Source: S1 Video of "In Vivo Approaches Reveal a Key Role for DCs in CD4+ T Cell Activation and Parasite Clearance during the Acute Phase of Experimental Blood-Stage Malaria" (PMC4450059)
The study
The authors deplete or visualise dendritic cells (DCs) in the mouse spleen to study what these cells do during acute blood-stage malaria, mainly with Plasmodium chabaudi. Spleens of living, deeply anaesthetised mice are exposed through a small incision and filmed by confocal intravital microscopy at different phases of infection.

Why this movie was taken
It is the non-infected control. It shows a region of the subcapsular red pulp of the spleen in a naïve C57BL/6.CD11c-YFP mouse, with no parasites given. YFP (green) is expressed in CD11c+ cells; CD11c is a widely used DC marker, though not fully exclusive to DCs. Green is the only marker; there is a single panel. Images come from a 3D volume 28 µm deep, with Z-steps of 4 µm, displayed at maximum colour intensity. One frame about every 19 s for about 31 min; elapsed time is printed at lower right. Scale bar 50 µm.

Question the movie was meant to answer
How do the YFP+ cells of the subcapsular red pulp look and behave over time, in position and in shape, in a mouse that has not been infected?

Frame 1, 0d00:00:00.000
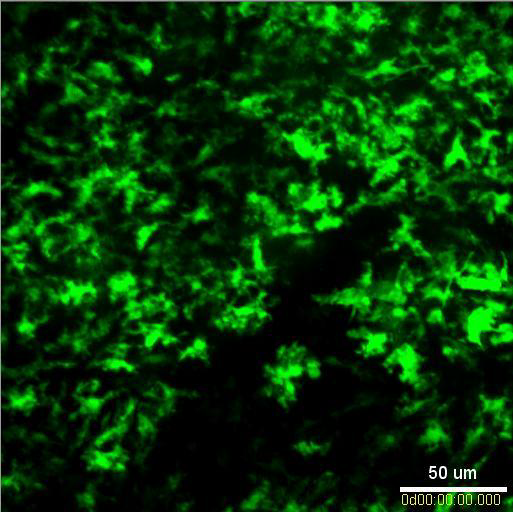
The subcapsular red pulp is the spleen's open blood filter. Arterial blood empties into cords of reticular cells and macrophages, then squeezes through slits into venous sinuses. Dendritic cells in these cords are placed to sample blood-borne antigen, and in other studies activated splenic DCs move to T-cell areas to prime T cells. Malaria-infected red cells would pass through this same filter, so this naïve mouse sets the baseline for how CD11c+ cells are placed, shaped and moving before any parasite arrives.

At rest, the tissue already holds a dense, nearly continuous population of YFP+ cells. Many are stellate or elongated, with bodies roughly 10–20 µm across and thin processes reaching toward neighbours, a form suited to surveying a large area. Some curve around small unlabelled spaces, as in the close-up, probably blood-filled cord spaces or sinuses. The large YFP-poor band could be a vessel, a trabecula or cords lacking CD11c+ cells; one marker cannot decide. YFP brightness varies widely between cells, perhaps reflecting different CD11c+ subsets, including some macrophages. The chunkier, brightest masses may be single cells or several overlapping through the projected 28 µm depth. Whether these cells stay put or migrate, and whether their processes are active, needs the later frames.

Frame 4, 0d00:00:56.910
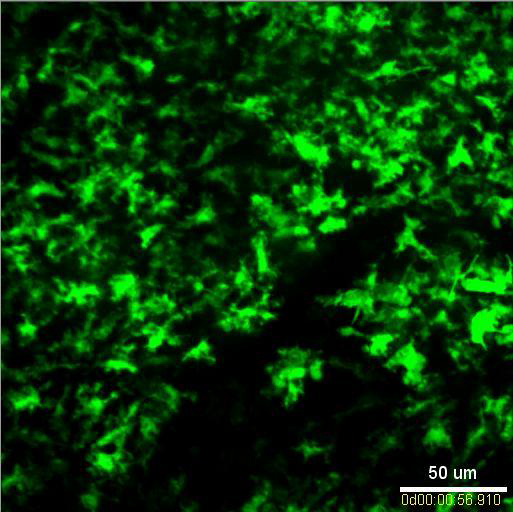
The CD11c+ cells hold their positions while remodelling their edges, which suits sentinels that sample passing blood by moving processes instead of crawling. Over 57 s the recognisable bodies, such as the branched cell beside the YFP-poor band and the Y-shaped cell above it, keep their neighbours. Their common shift of about 2 µm is tissue drift, not migration.

Some processes do change. One cell at the edge of the band lengthens a thin, downward process over successive frames, and just below it a neighbour's blunt lobe becomes a small knob on a narrow stalk. Change this fast probably reflects local actin assembly and retraction, although tilting through the projected depth could add to it.

In a dark gap, a faint YFP+ spot brightens almost in place and by 0:57 is a distinct round body about 4 µm wide. Brightening without travel suits a process tip or small cell rising into the imaged depth better than a fragment swept in by blood. A minute is too short to exclude slow migration.

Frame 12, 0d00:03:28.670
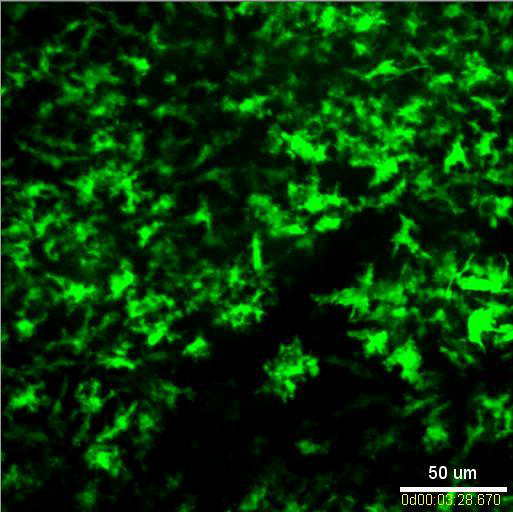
The CD11c+ cells stay anchored while their processes turn over within minutes, which strengthens the picture of stationary but active surveillance. Over 2.5 min, bodies along the YFP-poor band keep their neighbours apart from a shared drift of about 2 µm, with no clear crawling.

Extension is reversible. The knobbed process noted earlier persists on its stalk past 2.5 min, then thickens, and by 3:28 is a tapered projection about 5 µm shorter. The downward process on the cell above also shortens, while the Y-shaped cell puts out a short new leg into the band. Farther left, one cell loses its feet and becomes more compact. Asynchronous changes in neighbours point to local, probably actin-driven remodelling more than whole-tissue movement, although focus shifts could contribute.

The small round body in the dark gap dims where it stands after 1:15 and is no longer separate by 1:53. Fading in place, like its earlier brightening, suits a process tip or small cell moving through the imaged depth more than something carried by flow.

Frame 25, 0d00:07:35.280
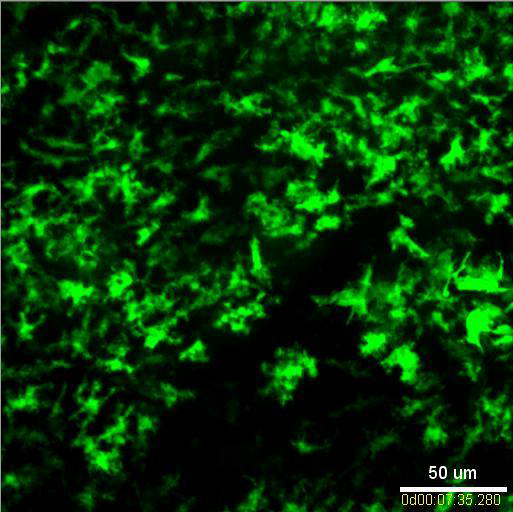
The CD11c+ cells keep their posts for over seven minutes while individual cells switch between branched and compact forms, which weakens the case for slow crawling and shows that shape at one instant is a poor label for cell type. Bodies on both sides of the YFP-poor band keep their neighbours.

Change runs both ways. In the close-up, one cell gradually withdraws a leftward process about 10 µm long, and a triangular cell loses its downward leg by about 5:41. Over the same minutes, a rounded cell farther left sprouts several thin arms. Such opposite changes fit cell-by-cell actin control better than a shared focus shift.

Beside the retracting cell, a solid body gains a round YFP-free hole about 3–4 µm wide, clear by 6:19 and still present at 7:35. This could be a large endocytic vacuole, a phagosome or processes curled around an unlabelled object. Without a cargo or membrane marker, uptake is only a guess.

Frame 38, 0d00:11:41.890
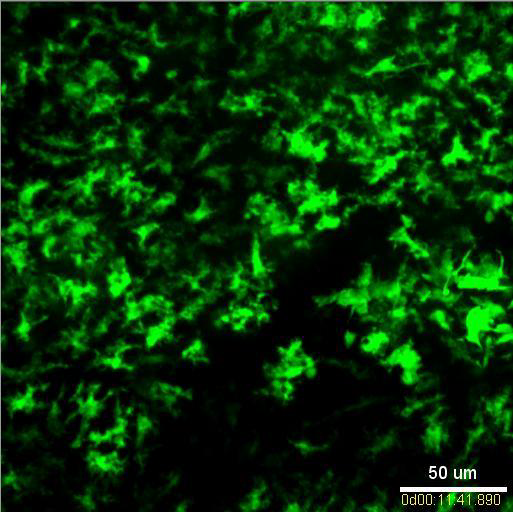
The CD11c+ cells remain posted in the cords at almost 12 minutes, and their remodelling now includes what looks like a piece separating from a cell. The compact cell that made and withdrew the knobbed process in the first minutes pushes out a new arm on the same side by 9:29. The arm's tip becomes a lobe by 10:26, and by 11:04 a body about 4 by 7 µm lies apart from the parent, where it stays. It may be a shed fragment, a tip still joined by a strand too thin or deep to see, or a second small cell that had been touching the first.

The branched cell above thins its downward process and its upper spike becomes blunter, without the body moving. The YFP-free hole in the close-up deepened until about 9:00–10:00 and is shallower but still open at 11:42. A space that lasts more than five minutes in one cell is harder to explain as a passing fold; a large vacuole or processes curled around an unlabelled object fit better, though no cargo is visible.

The very bright bar and the mass below it keep nearly the same outline, as do some other compact bright cells. They may be less motile cells, or partly autofluorescent material; saturation would hide internal changes.

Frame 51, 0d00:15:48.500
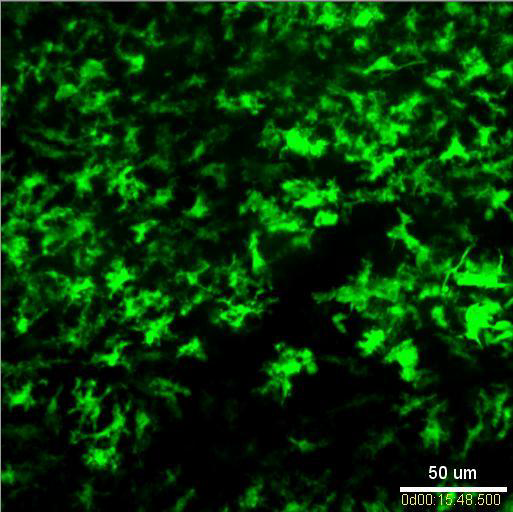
The CD11c+ cells still hold their posts, but the small body that seemed to separate from its neighbour now moves independently. It stays put at first, stretches and narrows by about 13:54, and by 15:48 is a curved sliver displaced roughly 7–8 µm toward the cell above, about half of this in the last 40 s, while that neighbour stays in place. This weakens my earlier idea of an inert shed fragment. A small motile cell, or a process whose connection runs out of sight, fits better; passive transport by blood flow remains possible.

In the close-up, the cell with the YFP-free hole finally closes it between about 14:13 and 14:51, some eight minutes after it opened, and becomes a solid, lobed body that later puts out short arms. The large isolated cell raises an upward spike by 12:19 and withdraws it by 14:32. From about 12:40 it also holds a round YFP-free space 3–4 µm wide, still open at 15:48. A vacuole or processes wrapped round an unlabelled object could produce either space.

Below the Y-shaped cell, a dimmer YFP+ neighbour pushes a broad lobe upward from about 13:35 and overlaps the tip of its trunk by 15:10–15:48. True contact cannot be told from overlap in depth.

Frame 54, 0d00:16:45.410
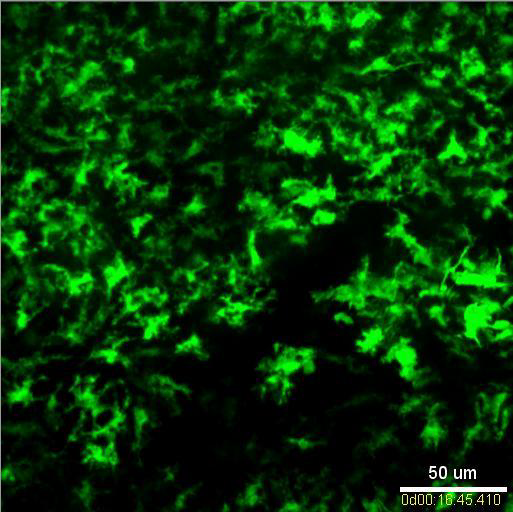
The CD11c+ cells keep their neighbours while several change outline within a minute, though part of this change may come from tissue movement. In the close-up, a central cell with many short arms takes a smoother, blocky outline by 16:26, then by 16:45 has a pointed top and a downward leg about 5 µm long. Its left-hand neighbour shows a clear arched process, roughly 12 µm long, from 16:26; part of that arc was already faintly present. The same frames carry one of the movie's larger tissue jumps, about 2 µm here, and YFP signal rises slightly across the field. A small change in imaged depth therefore probably contributes, alongside local actin turnover.

The small displaced body also changes form: the curved sliver folds into a V, briefly shortens to about 8 by 5 µm, and by 16:45 is a bent, arched body nearly 10 µm long, shifting only about 3 µm relative to nearby cells. Active bending favours a small motile cell or a live process over debris carried by blood, though tumbling of a flat fragment could look similar.

The dimmer lobe still lies over the lower end of the Y-shaped cell's trunk, making that end look broad.

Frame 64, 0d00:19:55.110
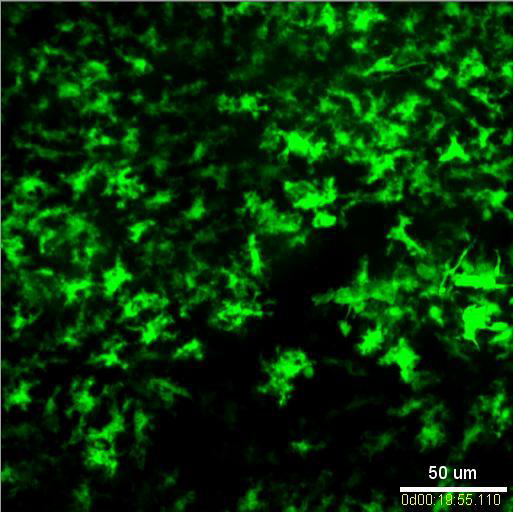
The CD11c+ cells keep their posts near 20 minutes, while one dimmer neighbour comes and goes beside a settled cell. The YFP+ lobe lying over the lower trunk of the Y-shaped cell slides off its tip after about 18:20. By 19:17 it is a separate oval about 9 by 5 µm, leaving the trunk with the slender, tapered end it had before. This is a dim cell or process that overlapped, perhaps touched, the Y-shaped cell for several minutes, not retraction by that cell. The isolated cell gathers its loose arms into a denser body, and its round YFP-free space stays open.

In the close-up, an elongated YFP+ mass resolves into a compact body about 10 µm long and separate material beside it from about 18:20. Two overlapping cells moving apart is as likely as one cell dividing its mass. Lower down, two neighbours frame a round unlabelled space roughly 8 µm wide, clearest near 19:00; its contents are unknown.

The small mobile body has shifted back about 4 µm, away from the cell above. That cell re-lengthens the thin downward process it has carried since the first minute, whose tip now ends close to the body. The process predates the body and no join is visible, so it is weak evidence for a tether; a small motile cell remains at least as likely.

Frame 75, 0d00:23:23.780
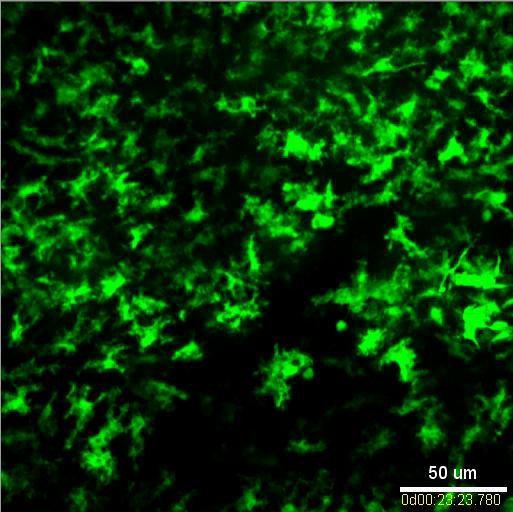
The CD11c+ cells stay at their posts past 23 minutes and keep exchanging one shape for another, now with more cells spreading than compacting on the far side of the YFP-poor band. A rounded cell there becomes stellate, sending up arms and a thin leg roughly 15 µm long, while the central cell in the close-up gradually loses its upward spike. Near it, another cell holds a slender oblique process for a couple of minutes, then shortens it. Processes also look crisper across this area, so a small depth shift may exaggerate the branching, but opposite changes in neighbours still point to local cytoskeletal control.

The small mobile body is compact by about 21:50 and close to a sphere, about 5 µm wide, by 23:24. It barely moves, and the thin process of the cell above has faded. That further weakens the tethered-process idea; a rounded-up small cell or a detached fragment both fit.

The isolated cell stays in place and still encloses the same YFP-free space, 3–4 µm wide, now open for more than ten minutes. The smooth, dimmer rounded lobe at its side briefly stands apart from it near 23:05. Such a long-lived space suits a stable vacuole or processes wrapped around an unlabelled object better than a passing fold; its contents are unknown.

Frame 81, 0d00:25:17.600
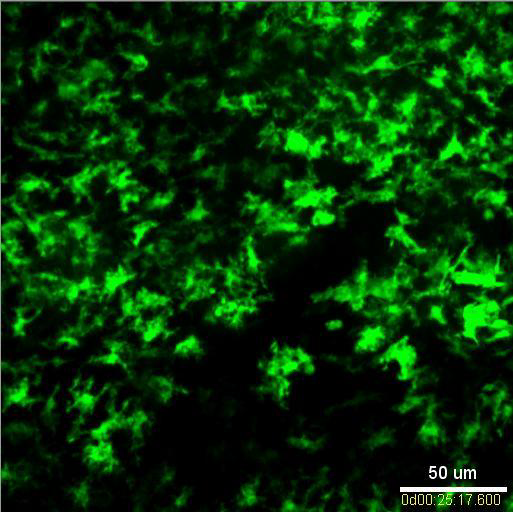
The CD11c+ cells still hold their posts past 25 minutes, with extension in some cells offset by retraction in neighbours, so the naïve network keeps its layout while its surveying edges turn over. In the close-up, a wedge-shaped cell draws out a tapered lower end by 24:20–24:58, and a straight process about 15 µm long becomes distinct farther left from about 24:00. Lower down, an elongated cell gathers into a compact body with one short, thin arm. Because several of these changes coincide with an upward tissue shift of about 2–3 µm, some may reflect depth drift as well as actin remodelling.

The isolated cell keeps its YFP-free space open, about as wide and as dark as two minutes ago, while its arms rearrange around it and the rounded lobe beside it comes back into touch. A space that persists while the edges turn over behaves like a lasting vacuole or an enclosed unlabelled object, though neither can be named without a cargo or membrane marker.

The small body stays spherical at first, then by 24:58 stretches into an oval about 8 by 4 µm, moving roughly 3 µm into the band. Renewed deformation after rounding favours a small live cell over a detached fragment, though passive tumbling is not excluded.

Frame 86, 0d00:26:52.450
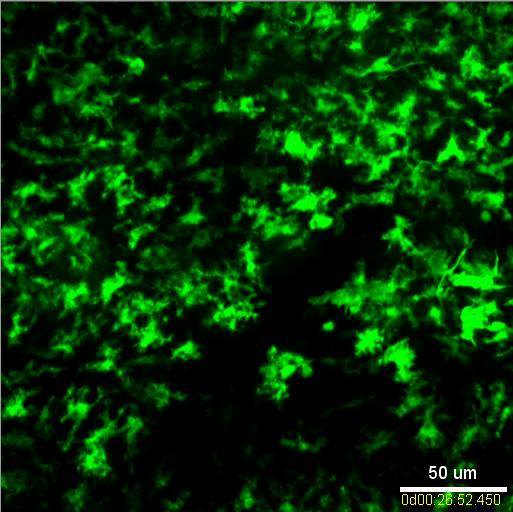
The CD11c+ cells keep their neighbours at almost 27 minutes and go on remodelling locally. In the close-up, the central cell sends a short, blunt arm upward, clear from about 26:14 and roughly 5 µm long by 26:52. Meanwhile a forked cell to its left pulls in its fork and narrows. Beside the YFP-poor band, the Y-shaped cell keeps its elongated trunk, about 24–26 µm from end to end, so not every cell is changing at once. Opposite changes in near neighbours again fit local actin assembly in one cell and retraction in another, but they coincide with a tissue jump, so some of the change may come from depth.

Cells on the close-up side of the band shift together by about 3–5 µm while the bright bar on the opposite side moves only about 1 µm, so the tissue is probably deforming slowly; no cell body clearly crawls. The YFP-free space in the isolated cell remains open.

The small body rounds again to about 5 µm by 25:55 and then hardly moves. Repeated stretching and rounding fits a small live cell that makes little headway, though a tumbling fragment could look similar.

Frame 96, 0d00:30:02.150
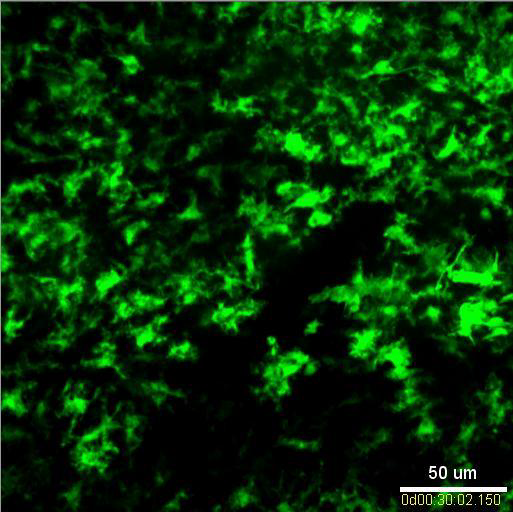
The CD11c+ cells reach 30 minutes with their layout intact, so the naïve network is best described as sessile bodies with constantly renewed processes. In the close-up, the central cell has withdrawn its blunt upward arm by about 28:27 and carries fine curved arms at 29:05–29:24 that fade by 30:02, while a nearby triangular cell draws out a taller spike. The rod-shaped cell at the band's edge, knobbly at 26:52, pulls in its side bumps and is a smooth, slender rod by 29:05, and a three-legged cell across the band loses a leg. Meanwhile a compact cell below the close-up opens into a looser form with YFP-free gaps. Such opposing changes again suggest local actin control.

The isolated cell ends with a small knob on its upper side, perhaps a stalked process like those seen earlier, and its YFP-free space becomes shallower without closing.

The small body puts out a protrusion on its band-facing side from about 27:30 and then follows it, advancing about 5–7 µm farther into the band relative to its neighbours. Extension ahead of displacement is what a crawling cell does, so a small, slowly motile cell is now the best reading; a loose fragment is still possible.

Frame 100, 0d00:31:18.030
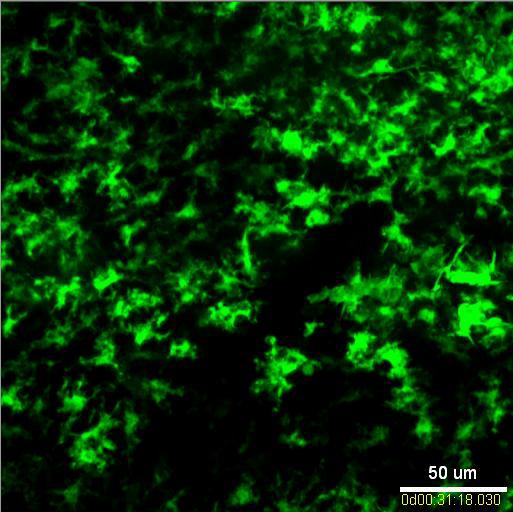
The CD11c+ cells end the 31 minutes as they began, holding their places while reshaping their edges. The clearest late change is in the compact cell from which the small body separated: from 30:21 it spreads a lacy lower fringe several micrometres deep, pierced by round YFP-free spots about 2–3 µm wide. Thin folds closing around fluid or unlabelled objects would look like this, as would overlapping fine processes. In the close-up, the broad cell reaching into the YFP-poor band grows thin processes from its lower side: one roughly 8–10 µm long shows by 30:40–30:59, and the edge is frayed by 31:18. Across the band's upper end, a fine strand appears to bridge two cells only at 31:18, so contact is unproven. Below the band, an isolated elongated cell gathers into a compact form. Local actin assembly and retraction probably underlie these changes.

The large isolated cell still encloses its YFP-free space. The small body becomes forked but hardly advances, still most like a small live cell.

For this naïve mouse, the baseline is therefore sessile bodies with restless processes. Half an hour cannot exclude slower migration, and one marker cannot separate DCs from CD11c+ macrophages.

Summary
The subcapsular red pulp filters blood through open cords, where CD11c+ cells sit among macrophages and stroma, placed to sample passing blood antigens. In this naïve spleen they form a dense network from 0:00, mostly stellate or elongated with thin processes. Over 31 min nearly all recognisable bodies kept their neighbours. A shared displacement of roughly 3–7 µm, uneven between regions, reflects tissue drift and deformation.

Within that fixed layout, cells remodelled in minutes. Processes shortened and legs were lost by 7:35 while a neighbour sprouted arms, and extension and retraction continued to 31:18. Outlines changed even between 3:28 and 11:42, when the tissue moved about 1 µm or less, so drift alone does not explain it. Fast changes near 16:26–16:45 and 26:14–26:52 coincide with tissue jumps and may partly be depth shifts. Opposite changes in neighbours suggest local actin control, which the movie does not show directly. One small body, separate from about 11:04, bent, rounded, stretched and advanced into the YFP-poor band. A dimmer lobe overlapped the Y-shaped cell's trunk from about 15:10 and was separate again by 19:17.

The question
In this uninfected mouse, YFP+ cells are sessile in position and active in shape: bodies stay put while processes extend, retract and branch, with no coordinated trend toward rounding or spreading. The frames at 0:00, 7:35, 16:45, 25:17 and 31:18 show the preserved layout, with the isolated cell, the rod-shaped cell and the bright bar as landmarks. Intervening frames show the remodelling. An independent study of uninfected CD11c-YFP spleens likewise describes subcapsular red pulp YFP+ cells as largely non-motile but actively extending and retracting dendrites (PMC3063765).

The movie answers the question clearly for most cells in this region over half an hour, and only partly beyond that. It is one field in one mouse, slower migration is not excluded, and projection hides depth movement. CD11c does not separate DCs from some macrophages; in that other study the subcapsular YFP+ cells also stained strongly for F4/80. The effect of infection needs the companion movies.

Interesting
1. The small body (about 5 µm when round, up to 10 µm when stretched) separated from a larger cell near 11:04 and ended roughly 12–15 µm from its start relative to nearby tissue, after a path of about 30 µm. After 27:30 a protrusion preceded its advance. It may be a small motile CD11c+ cell, or a shed fragment. Moderate confidence that it is alive. A nuclear dye, membrane label and finer Z-steps would decide.

2. YFP-free spaces, roughly 2–4 µm wide, differed in lifetime. One in the close-up opened near 6:00 and closed after about eight minutes; one in the isolated cell was present from about 12:40 to the end, over 18 min, while the cell's arms turned over. Several appeared in a compact cell's new fringe from 30:21. They could be macropinosomes, phagosomes containing old red cells, or spaces enclosed by processes. Good confidence in the lifetimes, low in the identity. Labelled red cells, injected fluorescent dextran and a membrane marker would distinguish these.

3. Remodelling differs between cells: compact bright cells, including the bar and the mass below it, kept most of their outlines while the loosely branched isolated cell turned over strongly. Compact shapes hide small edge changes and saturation hides internal ones, so the difference may reflect form as well as motility; a macrophage-like subset or autofluorescent material is also possible. Moderate confidence in the difference, low in its cause. Macrophage markers, lower laser power and a YFP-negative control would test it.

